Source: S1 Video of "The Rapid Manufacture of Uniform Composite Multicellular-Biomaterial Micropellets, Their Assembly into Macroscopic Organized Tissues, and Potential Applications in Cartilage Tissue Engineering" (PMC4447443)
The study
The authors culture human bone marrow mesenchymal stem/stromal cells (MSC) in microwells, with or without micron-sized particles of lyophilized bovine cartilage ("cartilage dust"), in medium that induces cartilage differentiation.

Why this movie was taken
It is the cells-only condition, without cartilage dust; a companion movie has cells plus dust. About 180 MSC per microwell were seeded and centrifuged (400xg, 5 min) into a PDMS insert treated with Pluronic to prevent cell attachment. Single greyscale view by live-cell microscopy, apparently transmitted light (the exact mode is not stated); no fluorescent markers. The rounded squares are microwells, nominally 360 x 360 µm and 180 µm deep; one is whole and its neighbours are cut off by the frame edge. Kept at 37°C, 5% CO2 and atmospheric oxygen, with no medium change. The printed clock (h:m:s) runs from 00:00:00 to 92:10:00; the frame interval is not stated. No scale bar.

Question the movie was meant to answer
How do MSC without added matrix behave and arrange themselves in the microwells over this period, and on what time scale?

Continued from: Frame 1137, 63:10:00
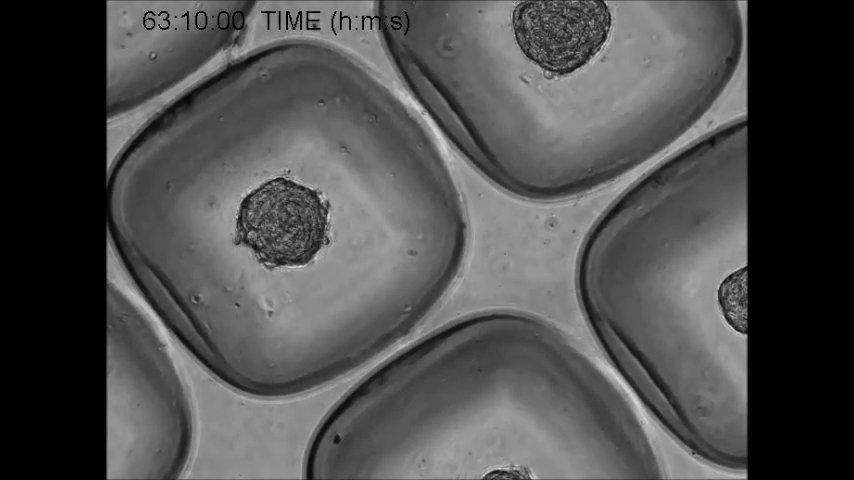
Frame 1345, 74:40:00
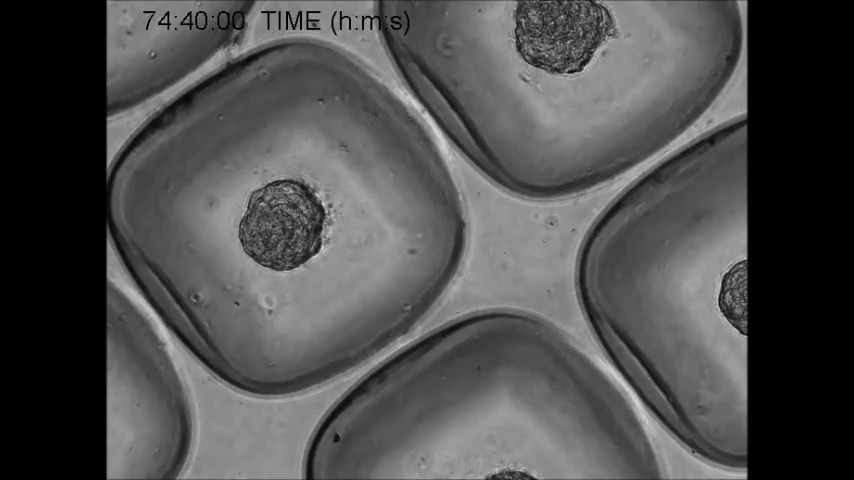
The MSC aggregates keep shedding or blebbing from the surface without losing cohesion, and the whole-well body closes into a smoother outline again. It passes through a rounded triangle at 67:00, with round bodies and fine strands at one corner, becomes nearly circular by 70:50, then briefly regains blunt corners at 72:40. Its footprint ends similar to or slightly smaller than before, so these shapes probably still reflect shifting contraction in the wrapping layer.

The body also turns slowly clockwise, by about 130° in total up to 72:40, roughly 70° of it after 67:00. Over that later stretch, material gathers on one side and does not go round with the turning surface. By 74:40 much of it lies as fine fragments just outside a dark, continuous margin. It is therefore probably debris left on the floor or only loosely tethered. Dying cells could supply it, but viability is unknown.

The upper aggregate roughens and broadens near 70:50, then carries a pointed projection from one side, perhaps a few cells pulled out or extruded. The lower one advances and withdraws, still unanchored.

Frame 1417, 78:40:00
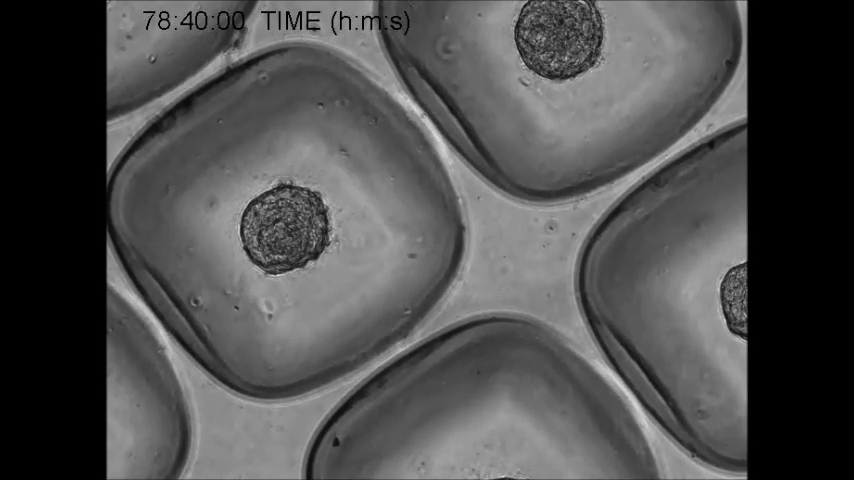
The MSC aggregates are still reshaping and turning at an essentially unchanged size, so the long plateau reflects a balance of cohesion and shifting tension rather than a static tissue. The whole-well body turns counterclockwise by about 55° up to 76:40, then back again by 78:40. Meanwhile it goes from lobed at 75:20 to nearly circular by 77:20, then gains blunt, flattened sides. Concentric contours persist, so the wrapping layer of elongated cells is probably still contracting unevenly.

The fragments do not all stay on one side: from 75:20, as the body turns, they also lie along the adjacent margin. Two dark round bodies stand there at 78:00, and over the next half hour a body like them appears progressively farther round the same way as the returning aggregate. Some material therefore probably travels with the surface, while some is left on the floor.

The upper aggregate's projection appears farther around the margin by 76:00. A point is back near the original side at 77:20, and by 78:40 the outline is smooth and almost circular. Back-and-forth turning or a second protrusion would explain this; either way, the outgrowth is temporary.

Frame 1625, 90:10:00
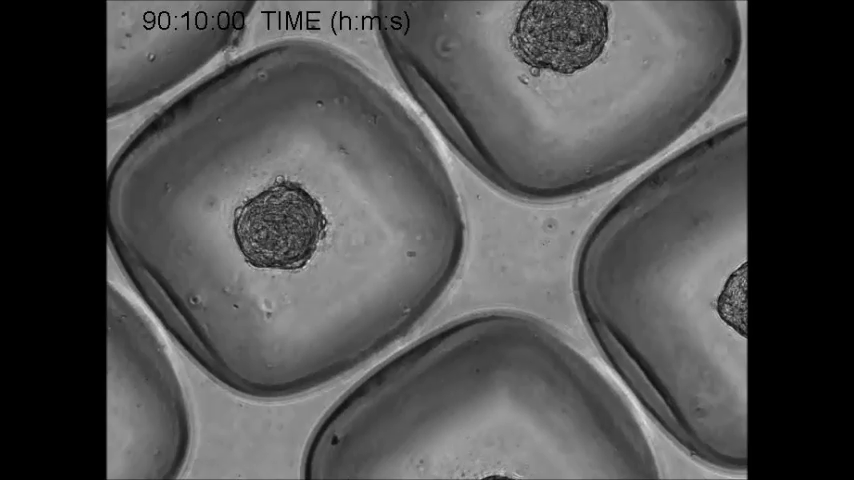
The MSC aggregates remain cohesive near the end of the fourth day, but their surfaces enter another shedding or blebbing phase. The whole-well body is lobed and notched at 80:40, nearly circular by 82:30, then blunt-cornered, round again and faceted by 90:10, with almost the same footprint. Contraction in the wrapping layer is probably still uneven. Turning is now slight, apart from a clockwise turn of about 60° around 84:00.

Round bodies stand just off one side from 82:30, then occupy several sides by 88:20. At 90:10 pale bodies sit both against and beyond the dark margin, as expected if surface cells bleb or are extruded. Nutrient depletion without medium change could contribute, but viability is unknown.

The upper aggregate becomes angular by 88:20 and carries round bodies at 90:10. The lower aggregate moves in and out of view, still unanchored. The whole-well footprint has kept the tenth it gained near 36 hours and changed little since, so there is no sign of steady growth, though cartilage matrix could be accumulating unseen.

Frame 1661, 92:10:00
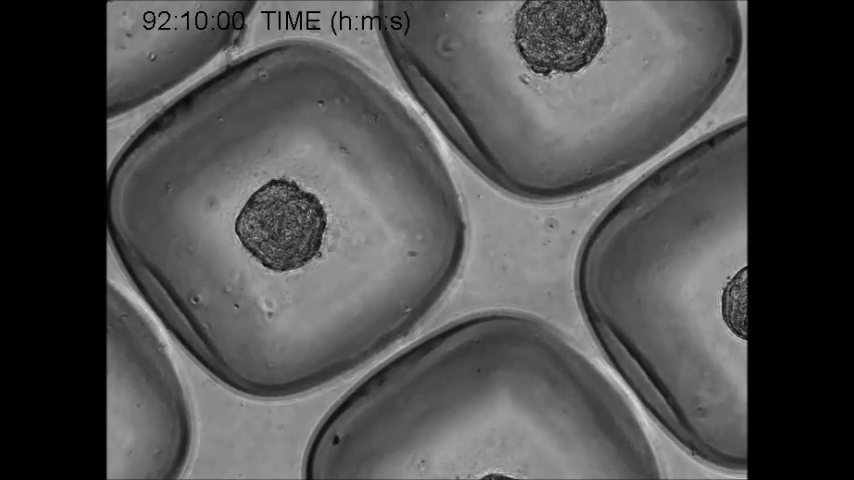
The MSC aggregates end the movie cohesive and compact, as this last shedding or blebbing phase largely subsides. In the whole well, a pale round body stays on one side until about 91:10 and is no longer distinct by 91:30, leaving a dark, mostly continuous margin with fine material outside. It may have been shed, absorbed or hidden. The outline changes abruptly between 90:30 and 90:40, perhaps by a small tumble. From 91:00 to 92:00 all sides of the margin creep counterclockwise together by about 45°, carrying a small round body with them, then slip back about 10°, so the whole body is still turning at the end. A notch at 91:10 fills within an hour, at nearly constant footprint. The upper aggregate also loses round bodies and becomes rounder.

Without added matrix, then, MSC gathered within about two hours, smoothed over roughly the first day, and for three more days remodelled and turned without further shrinkage, apart from a single rise of about a tenth in footprint near 36 hours. Whether they became chondrogenic or deposited matrix cannot be judged here.

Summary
Pluronic largely denies the MSC a substrate, so they hold mainly each other and any matrix they make. Adhesion and actomyosin tension probably drive assembly, though neither is labelled. At 00:00 the cells are a loose heap of separate round cells. By 00:30 the heap draws in and hauls its outlying lobe with it, and by about 02:00 fast gathering is largely over, at just under half the starting footprint. Slower compaction follows to about 40% by six hours; cell outlines fade by 08:30, and by 17:10 the whole-well and upper aggregates are cohesive bodies. Curved contours parallel to the edge by 27:30 suggest elongated cells wrapping the surface. Until 92:10 the aggregates neither disperse nor shrink further. They alternate between round, oval and angular outlines, and pass through phases with small round bodies at the margin, probably blebs or extruded cells. The whole-well aggregate turns repeatedly as one body, with pauses and reversals. Its footprint rises by about a tenth near 36 hours and stays there, which tilt, relaxation or matrix could explain.

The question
The movie answers clearly how the cells arrange themselves and how fast, and only partly how they behave. Without added matrix, MSC self-assemble into compact, mobile aggregates, apparently one per visible well. Most gathering takes about two hours (00:00, 00:30, 00:40, 02:00). Smoothing takes most of the first day (08:30, 17:10, 27:30), followed by three days of remodelling and turning with no further shrinkage (33:30, 63:10, 92:10). Human bone marrow fibroblast spheroids also compact over the first day and then hold their size, and blocking myosin reduces but does not abolish this (PMC6329783). In the companion movie the heap with dust contracts more slowly, keeping about three quarters of its footprint at two hours and half at 08:30, and it is still slightly shrinking after 50 hours. Only one well here is whole, so consistency is supported mainly by cropped neighbours. Adhesion molecules, viability, matrix and chondrogenic differentiation cannot be judged.

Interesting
Repeated whole-body turning: all sides of the margin move together, through about half a turn from 20:10 to 23:10, about 50° at 33:00–33:30, 110° at 35:00–35:50 and half a turn from 39:10 to 45:20, then back the other way by 55:00. The turning is secure, its cause is not. The reversals make a steady fluid current unlikely; basal cell traction or unbalanced contractility could drive it. Sparse nuclear labelling with 3D tracking, with and without blebbistatin and beads to report fluid flow, would test it.

Recurrent surface roughening: round bodies accumulate near 50:40, 63:10 and 90:10, then become less distinct after the first and last of these. This could be blebbing, extrusion of dying cells, or stress from unchanged medium. The recurrence is fairly secure, the identity is not. Annexin V, a caspase reporter and a membrane-impermeant dye, with and without medium changes, would separate these.

Sudden changes of outline: the near-circular body becomes oval within 20 minutes at 12:20–12:40, loses that shape near 23:00, and gains a tenth in footprint at 35:20–36:40. Tumbling of an uneven body is the likeliest reading of the first two, but a contractile outer layer pulling unevenly could contribute, and the third did not reverse. I am moderately confident. Volume imaging would separate tilt from growth, and live F-actin and myosin imaging, with laser cuts to the surface layer, would test contraction.

